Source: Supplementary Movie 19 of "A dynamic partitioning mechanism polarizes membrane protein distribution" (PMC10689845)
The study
The authors ask how proteins attached to the inner face of the plasma membrane become arranged in the membrane of migrating cells, mainly in Dictyostelium, using live imaging, photoconversion, single-molecule tracking, optogenetics and simulation.

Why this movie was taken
It is part of the single-molecule imaging of PKBR1, a kinase held in the membrane by a myristoyl lipid anchor. A living Dictyostelium cell, under an agarose sheet, is filmed by TIRF microscopy at its ventral (substrate-attached) surface. Green spots are single PKBR1-Halo molecules labelled with the dye TMR; magenta is the PIP3 sensor PH-PKBA-eGFP, used to mark "front-state" (signalling-active) membrane. The methods give 30 frames/s for PKBR1 and 1 frame/s for the PIP3 sensor. One merged panel follows a title card reading "Example #1"; further examples may follow, but this is not confirmed. The card says playback is in real time; no clock is visible in the frames supplied. Scale bar 3 µm. No drug treatment is stated for this movie.

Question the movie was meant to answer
Where are individual PKBR1 molecules, and how do they move, in membrane regions with different PIP3 levels?

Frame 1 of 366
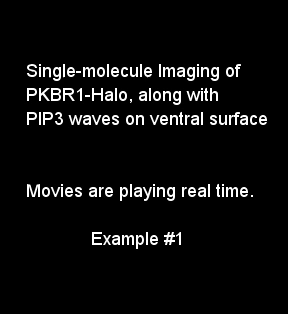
The system is the inner leaflet of a Dictyostelium cell's ventral plasma membrane, where an excitable signalling network divides one continuous membrane into front and back states. From other work, Ras and PI3K activity raise PIP3 in front-state regions, while PTEN degrades it and helps maintain PI(4,5)P2-rich back-state membrane. These states can travel as waves along the ventral surface, and the same network drives protrusion in migrating cells. PH-PKBA-eGFP reports the front state because its PH domain binds PIP3 and recruits it from the cytosol.

PKBR1 is an Akt-related kinase, activated through TORC2 and PDK1, that lacks a PH domain and is held in the membrane by its myristoyl anchor. It therefore need not follow PIP3 by direct binding. It could be spread evenly, or become patterned because it binds, unbinds or diffuses differently in the two states. Following single TMR-labelled molecules can help separate these: lateral steps report mobility, while appearance and disappearance report exchange with the cytosol, although bleaching also ends a track.

This frame is only the title card, naming PIP3 waves on the ventral surface and real-time playback. No cell is visible, so its wave state and PKBR1's distribution cannot yet be judged.

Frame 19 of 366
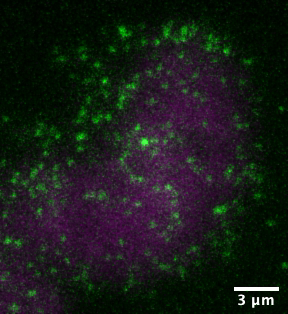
The cell's ventral membrane is already split into two states. PH-PKBA marks a broad, bent PIP3-rich territory more than 10 µm across, presumably a front-state wave, while the flanking membrane recruits little sensor. PKBR1 molecules lie in both states, but not evenly: they are brighter and more crowded in the PIP3-poor indentation of the band and along the cell's rim, and sparser and fainter across much of the PIP3-rich interior. PKBR1 spots in the indentation indicate that membrane is still attached there, so the low PIP3 probably marks back-state membrane rather than a gap in contact.

This argues against PKBR1 simply following PIP3, as expected for a kinase without a PH domain. One possibility is that PKBR1 binds or diffuses differently in the two states. Faster diffusion would smear a molecule's light during an exposure and make it look fainter, so spot counts alone could exaggerate the depletion. One snapshot cannot separate mobility from exchange, nor show which way the wave is travelling.

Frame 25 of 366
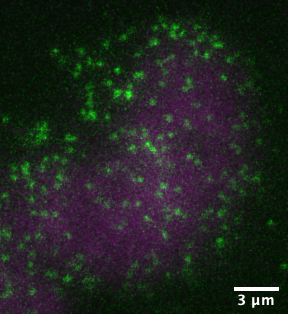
Over this interval, about 0.2 s if playback is real time, PKBR1 molecules rearrange locally while the front and back territories hold their positions. The PIP3 sensor was sampled only about once per second, so its steady outline cannot exclude slow wave travel.

In PIP3-poor membrane, the spots shift and regroup by fractions of a micron between frames, yet the population remains dense there and along the rim. This is what lateral diffusion of a lipid-anchored protein would produce. A few isolated spots outside the cell stay put, probably dye stuck to the glass, so stage drift does not explain the movement. One loose group of back-state spots draws into a tighter patch, but chance crowding could do this as well as real clustering.

The PIP3-rich interior still contains sparser, fainter spots, a few of which seem to persist near one place. Front-state membrane therefore does not exclude PKBR1, but crowding makes individual tracks too uncertain to compare mobility or exchange.

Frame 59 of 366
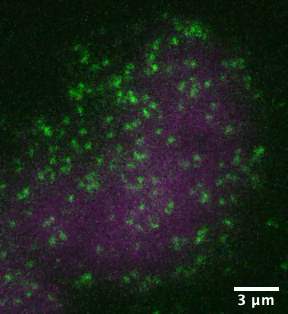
PKBR1's back-state bias persists while most of its molecules reshuffle, so the pattern belongs mainly to a mobile population. Over about 1.1 s in real time, the PIP3-poor indentation keeps brighter, somewhat denser spots, although their arrangement changes almost completely. The tight back-state patch noted earlier loosens within a fraction of a second and other groups form and scatter, which favours chance encounters over stable clusters. A few small sites stay filled for most of this second, one in the centre of the PIP3 band and one in the indentation. They could be immobilised PKBR1, or dye stuck beneath the cell like the unmoving spots outside it.

The PIP3 territory keeps nearly the same outline across one new sensor exposure, with only its two ends drawing in slightly. Actin waves in Dictyostelium travel at about 0.1 µm/s on average (PMC3199247), so little displacement is expected. Within the band, PKBR1 stays sparser on its outer side, but faint spots and haze persist near the boundary with the indentation. The haze could be fast-diffusing PKBR1 or unresolved cytosolic molecules. One second is too short for diffusion to erase so broad a pattern, so what sustains it remains open.

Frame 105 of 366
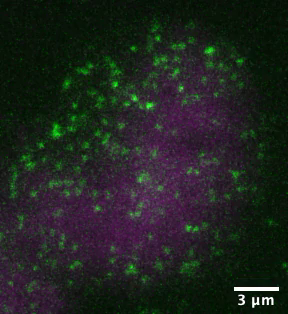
PKBR1 keeps its back-state bias through another 1.5 s, with most molecules turning over around a few that do not move. Bright groups form and break up along the free edge of the PIP3-poor indentation within about a quarter of a second, fitting diffusing molecules that meet by chance. Some of the brightest spots, in the indentation and in the loose run where it meets the upper arm of the PIP3 band, instead hold the same small sites for a second or more. Similar fixed sites lie inside the band, so they are not a back-state feature and may include dye stuck beneath the cell. Nearly 3 s of movie have passed, enough for diffusion at typical lipid-anchored rates to blur the boundary by roughly a micron, so its persistence hints that mobility or binding differs between the states.

The other arm of the band, near the separate PIP3 patch at the margin of the view, has drawn back by nearly 1 µm since the recording began. PKBR1 there thins as well and does not fill in, as would happen if that membrane were lifting from the glass. A small dim patch within the band also has few PKBR1 spots and may likewise be slightly lifted. The indentation's outer edge may have drawn in slightly.

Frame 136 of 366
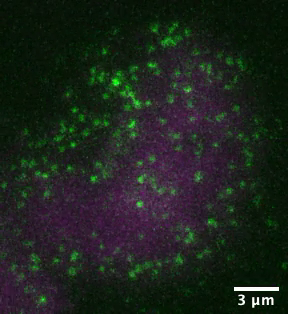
PKBR1 shows two behaviours side by side: fixed spots within a reshuffling majority. In the PIP3-poor indentation, a bright spot stays at nearly the same place throughout this second, and another site at the boundary with the PIP3 band is occupied as steadily. A bright cluster on the indentation's free edge also lingers, then loosens and dims. Freely diffusing molecules would usually have left such small sites. Some PKBR1 may be held by the cortex or a binding partner, but dye stuck beneath the cell or successive visitors could look similar.

Several sites in the PIP3 band, including a central one, are occupied just as steadily, so fixed spots are not exclusive to the back state. The band's small dim patch keeps its PIP3 deficit, about a quarter below its surroundings, yet PKBR1 has now entered it, rising about threefold to nearly one spot per 2 µm². That weakens the idea that the patch is simply lifted membrane; it may be a place with less PIP3. The end of the PIP3 arm near the marginal patch retreats by roughly another half micron, and PKBR1 there keeps thinning.

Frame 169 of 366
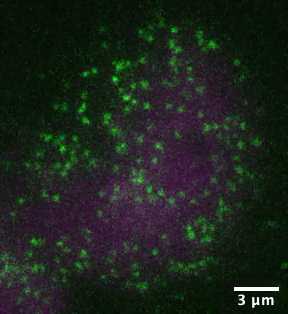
Some PKBR1 molecules, or the sites that hold them, persist while the surrounding population keeps reshuffling. The bright spot in the PIP3-poor indentation is present or refilled throughout another second, though dimmer by the end, which fits a slow or repeatedly occupied site. Neighbouring spots disperse and regroup, so most PKBR1 still looks mobile.

The site in the centre of the PIP3 band also persists, changing between one or two bright spots and a hazy, multi-spot cluster. A single stuck dye would not spread like that. Several molecules probably gather there, or the membrane may be folded or sit closer to the glass.

Faint PKBR1 spots and haze also build up around the separate PIP3 patch at the margin of the view, by about 40%, while its PIP3 signal stays level. PKBR1 is therefore probably entering, since better contact with the glass should have brightened the sensor too, and the back-state bias is not absolute. The neighbouring arm of the main PIP3 territory goes on fading and drawing back, with PKBR1 thinning alongside it. The rest of the territory barely shifts, so wave travel cannot explain the reshuffling elsewhere.

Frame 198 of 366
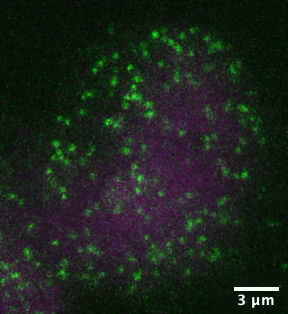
PKBR1 keeps mixing, but its back-state bias has weakened by about 6 s into the recording: the PIP3-poor interior now holds roughly 0.7 spots/µm², little more than the 0.6–0.7 in the more PIP3-rich membrane. Neighbouring spots in the indentation rearrange almost every time they are sampled, and a ring-like group at the opposite rim breaks up within about half a second.

Most of the PIP3 territory stays put, yet the end of the arm near the marginal patch has retreated about 2 µm since the start and lost nearly a third of its PIP3 signal. PKBR1 has fallen there by a similar fraction, whereas back-state recovery should have raised it. That membrane is probably lifting from the glass, although a front state fading faster than PKBR1 returns is also possible. Over the same 6 s, PKBR1 has nearly doubled along the adjoining outer side of the band. The marginal patch also keeps its raised PKBR1, so that build-up was sustained.

The central PIP3-band site swells into a hazy, multi-spot cluster, then thins to a few spots without vanishing. That suggests changing occupancy at a persistent site, perhaps a fold or close contact.

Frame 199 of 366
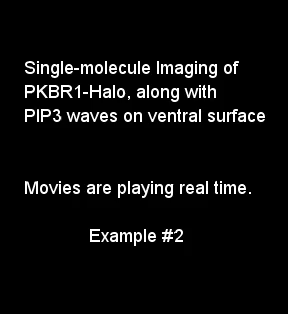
The first recording ends here, and a card announces a second example, so the disappearance of PKBR1 and PIP3 signal is an edit, not a membrane response. In the first cell PKBR1 was only about 1.2–1.8 times denser in PIP3-poor interior membrane than where PIP3 was highest, but its mobility differed more. Displacements between successive frames correspond to diffusion of about 0.12 µm²/s in PIP3-poor and 0.28 µm²/s in PIP3-rich membrane. A roughly twofold difference remains when the fixed spots are left out, so back-state binding that slows PKBR1 is a good candidate. State and place were still not separated: adhesion, membrane contact or cortex could differ locally, and the one stretch of PIP3 boundary that moved lost PKBR1 along with PIP3.

A second example, probably another cell or another moment, can test this. If PKBR1 responds to membrane state, it should again be sparser and faster where PH-PKBA is recruited, whatever the shape of the territory. If a PIP3 boundary travels, PKBR1 should redistribute with it. Sparser labelling would also make it easier to tell slow or bound molecules from successive visitors.

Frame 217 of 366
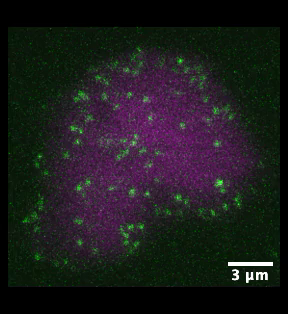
A second cell, or possibly the first at another moment, shows the same bias under a different geometry: a PIP3-rich front state occupies most of its ventral membrane, and PKBR1 molecules are concentrated in the PIP3-poor fringe, including beside the concave edge. The fringe holds nearly twice as many spots per area as the most PIP3-rich membrane. Repeating this with a new territory shape makes a local adhesion quirk in the first example less likely as the whole explanation.

The exclusion is again partial. A loose group of PKBR1 spots lies well inside the PIP3 territory, where the sensor is about nine-tenths as bright as at its strongest. High PIP3 therefore does not by itself keep PKBR1 away; these molecules may be bound there, or lie at a fold or close contact.

The rim itself is a confounder, because curved or ruffled edge membrane can gather spots regardless of state. Labelling looks sparse enough to follow some molecules, but one frame shows neither their mobility nor whether the front state is spreading or retreating.

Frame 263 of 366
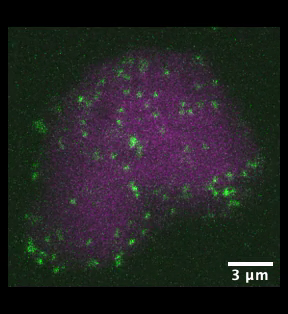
PKBR1 reshuffles quickly while its back-state bias holds, as in the first example. Over about 1.5 s, spots along the PIP3-poor rim regroup almost every time they are sampled, yet the rim stays about 1.5 times as populated as the PIP3-rich interior, in places more than a micron outside the main PIP3 signal. That gap shows attached membrane beyond the front state. The PIP3 territory barely moves, so this cell still does not show PKBR1 following a travelling boundary.

Within the lobe beside the concave edge, where PIP3 is moderately high, PKBR1 remains sparse. One spot there can be followed frame by frame for the last second and strays only a few tenths of a micron, so it is probably a single slow PKBR1 molecule. Another, on a weakly PIP3-positive flank, hardly moves throughout and may be immobilised PKBR1 or stuck dye.

The central group persists too, ending as a bright cluster, despite PIP3 being high there. A close contact, fold or slower, bound PKBR1 could maintain it, so PIP3 level alone does not set where PKBR1 lingers. Rim crowding at the outer end of the concave edge also keeps recurring, probably from retention or edge geometry.

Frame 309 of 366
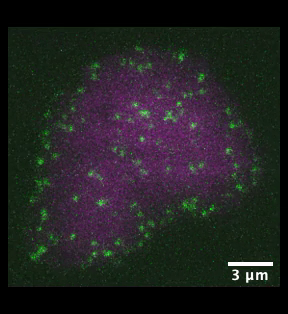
PKBR1 keeps lining the PIP3-poor fringe while its molecules change places, and the crowded sites prove only partly fixed. Over about 1.5 s, the bright central cluster inside the front state breaks up within roughly half a second, leaving scattered spots, but one small site beside it then stays filled almost continuously. The cluster was probably passing molecules gathered around a slow or immobile one. The dense group at the outer end of the concave edge likewise spreads out, leaving a string of PKBR1 along the neighbouring rim.

In the lobe beside the concave edge, the isolated spot is present at every sampling and has now strayed only about a quarter of a micron around its mean position for more than 2 s. It is probably one slow PKBR1 molecule, wandering a little rather than stuck, so slow movement is not exclusive to the back state.

The front state itself barely shifts. The broad PIP3-rich region on the other side of the concave edge gains PKBR1, and within the interior the most PIP3-rich membrane is no sparser than the moderately PIP3-rich. The bias now separates fringe from interior more than high from low PIP3, so rim geometry is as plausible a cause as state-dependent binding.

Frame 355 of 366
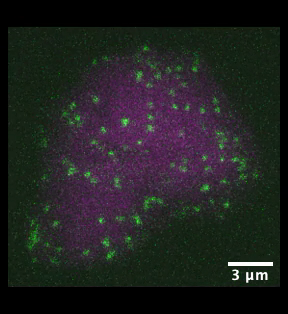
PKBR1 keeps exchanging places within a nearly steady front state, and its bias toward PIP3-poor membrane is looser here than at the start of this example. Over about 1.5 s, crowding at the outer end of the concave edge disperses and recurs elsewhere along the edge, and a streaked group gathers at the rim of the lobe. Such shifting gatherings suggest mobile PKBR1, not fixed binding patches.

One flank empties: its outer strip drops from about six spots at a time to one or two, while the membrane a micron or two inside gains several. PIP3 there is fairly weak and its outline on that side does not move. The cell edge has probably lifted or drawn in, displacing PKBR1 inward, with no change of signalling state to explain it.

The lobe's slow spot vanishes within a single frame almost as soon as this interval begins, after more than 2.5 s in place, and its site is left empty. So abrupt a loss fits bleaching or release better than a gradual change in mobility. Much of the lobe stays sparse, yet spots enter strongly PIP3-rich membrane elsewhere, and one central site there stays filled throughout. The front state is clearly no barrier to PKBR1.

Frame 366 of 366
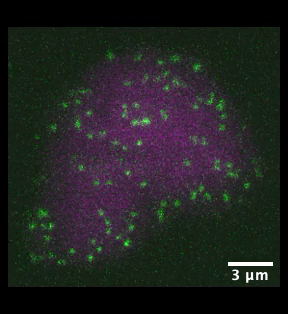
PKBR1 stays mobile but keeps collecting in the PIP3-poor fringe as the recording ends, best seen at the outer rim of the lobe. There, within about 0.4 s, a streak of molecules spreads into an arc, draws into a looser group and scatters again, while the neighbouring centre of the lobe stays sparse. The crowd lasts while its arrangement does not. PKBR1 at this cell's rim moves about as fast as in the interior, so edge curvature or a greater membrane area in view could hold the crowd as well as binding.

One bright spot on a weakly PIP3-positive flank wanders roughly a micron and can be followed from frame to frame. It is probably one molecule diffusing laterally and not exchanging with the cytosol.

PKBR1 again gathers in the strongly PIP3-rich centre, ending as a close pair, so the front state is no barrier. Across this example diffusion is about 0.2–0.3 µm²/s whatever the PIP3 level, so the slower back-state movement of the first cell is not repeated, perhaps because the PIP3-poor membrane here is nearly all rim. The sensor image is not renewed in this last fraction of a second. Both examples support a partial bias away from PIP3, without showing PKBR1 follow a travelling wave.

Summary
The inner leaflet of the *Dictyostelium* ventral membrane is divided into signalling-active front and quieter back states, and PKBR1, held by its myristoyl anchor, moves through both. In the first example (about 0.6–6.6 s of movie time), PH-PKBA marks a broad, bent PIP3-rich territory. PKBR1 is about 1.2–1.8 times denser in the PIP3-poor interior than where PIP3 is highest, and diffuses about half as fast there; the density bias fades in the last second. One arm of the territory retreats about 2 µm, but PKBR1 thins there too, so that membrane may be lifting. The second example (about 7–12 s) shows a larger, nearly steady front state with PKBR1 lining its PIP3-poor fringe, about 1.2–1.8 times denser than the interior. Inside, density does not fall with rising PIP3, and mobility is similar everywhere. Most molecules rearrange within fractions of a second, as lateral diffusion would produce, while some sites stay fixed in both states. State-dependent binding that slows PKBR1 would explain the first cell; edge geometry remains an alternative in the second.

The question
The movie answers partly. For location, PKBR1 favours PIP3-poor membrane without being excluded from PIP3-rich membrane: frames 59 and 105 show the crowded indentation, and frames 217 and 366 the populated fringe with bright spots deep in the front state. The study's Supplementary Movie 1, followed over minutes, shows a clearer depletion of PKBR1 where PIP3 waves pass. For movement, displacements between frames give about 0.12 µm²/s in PIP3-poor and 0.28 µm²/s in PIP3-rich membrane in the first example (frames 20–198), but 0.2–0.3 µm²/s everywhere in the second (frames 218–366). Fixed or slow spots occur in both states, including one lobe molecule followed from about frame 231 to 310. How long PKBR1 stays bound in each state is not answered, because crowding and bleaching cut tracks short, and no PIP3 boundary carries PKBR1 with it.

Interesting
First, PKBR1 moves about twice as fast in the first cell's front state, and its spots look fainter over parts of it. Weaker back-state binding partners there could explain both. Confidence is moderate, since the second cell does not repeat it; tracking sparse label in cells with large back-state areas away from the rim would test it.

Second, some PKBR1 lingers within strongly PIP3-rich membrane: a central site stayed filled in both examples. Front-state PKBR1 may sometimes bind a partner, perhaps its activation machinery, though folds, chance or dye stuck to the glass could explain it. Confidence is low; two-colour tracking with TORC2 components, and dye-only controls, would help.

Third, PKBR1 changes in places where PIP3 does not: it builds up at the first cell's marginal patch and leaves one flank of the second. Membrane contact and edge shape may redistribute it independently of PIP3. The changes are fairly certain, their cause is not; co-imaging a uniform membrane dye and an unrelated lipid-anchored protein, as a wave passes one fixed place, would separate shape from state.

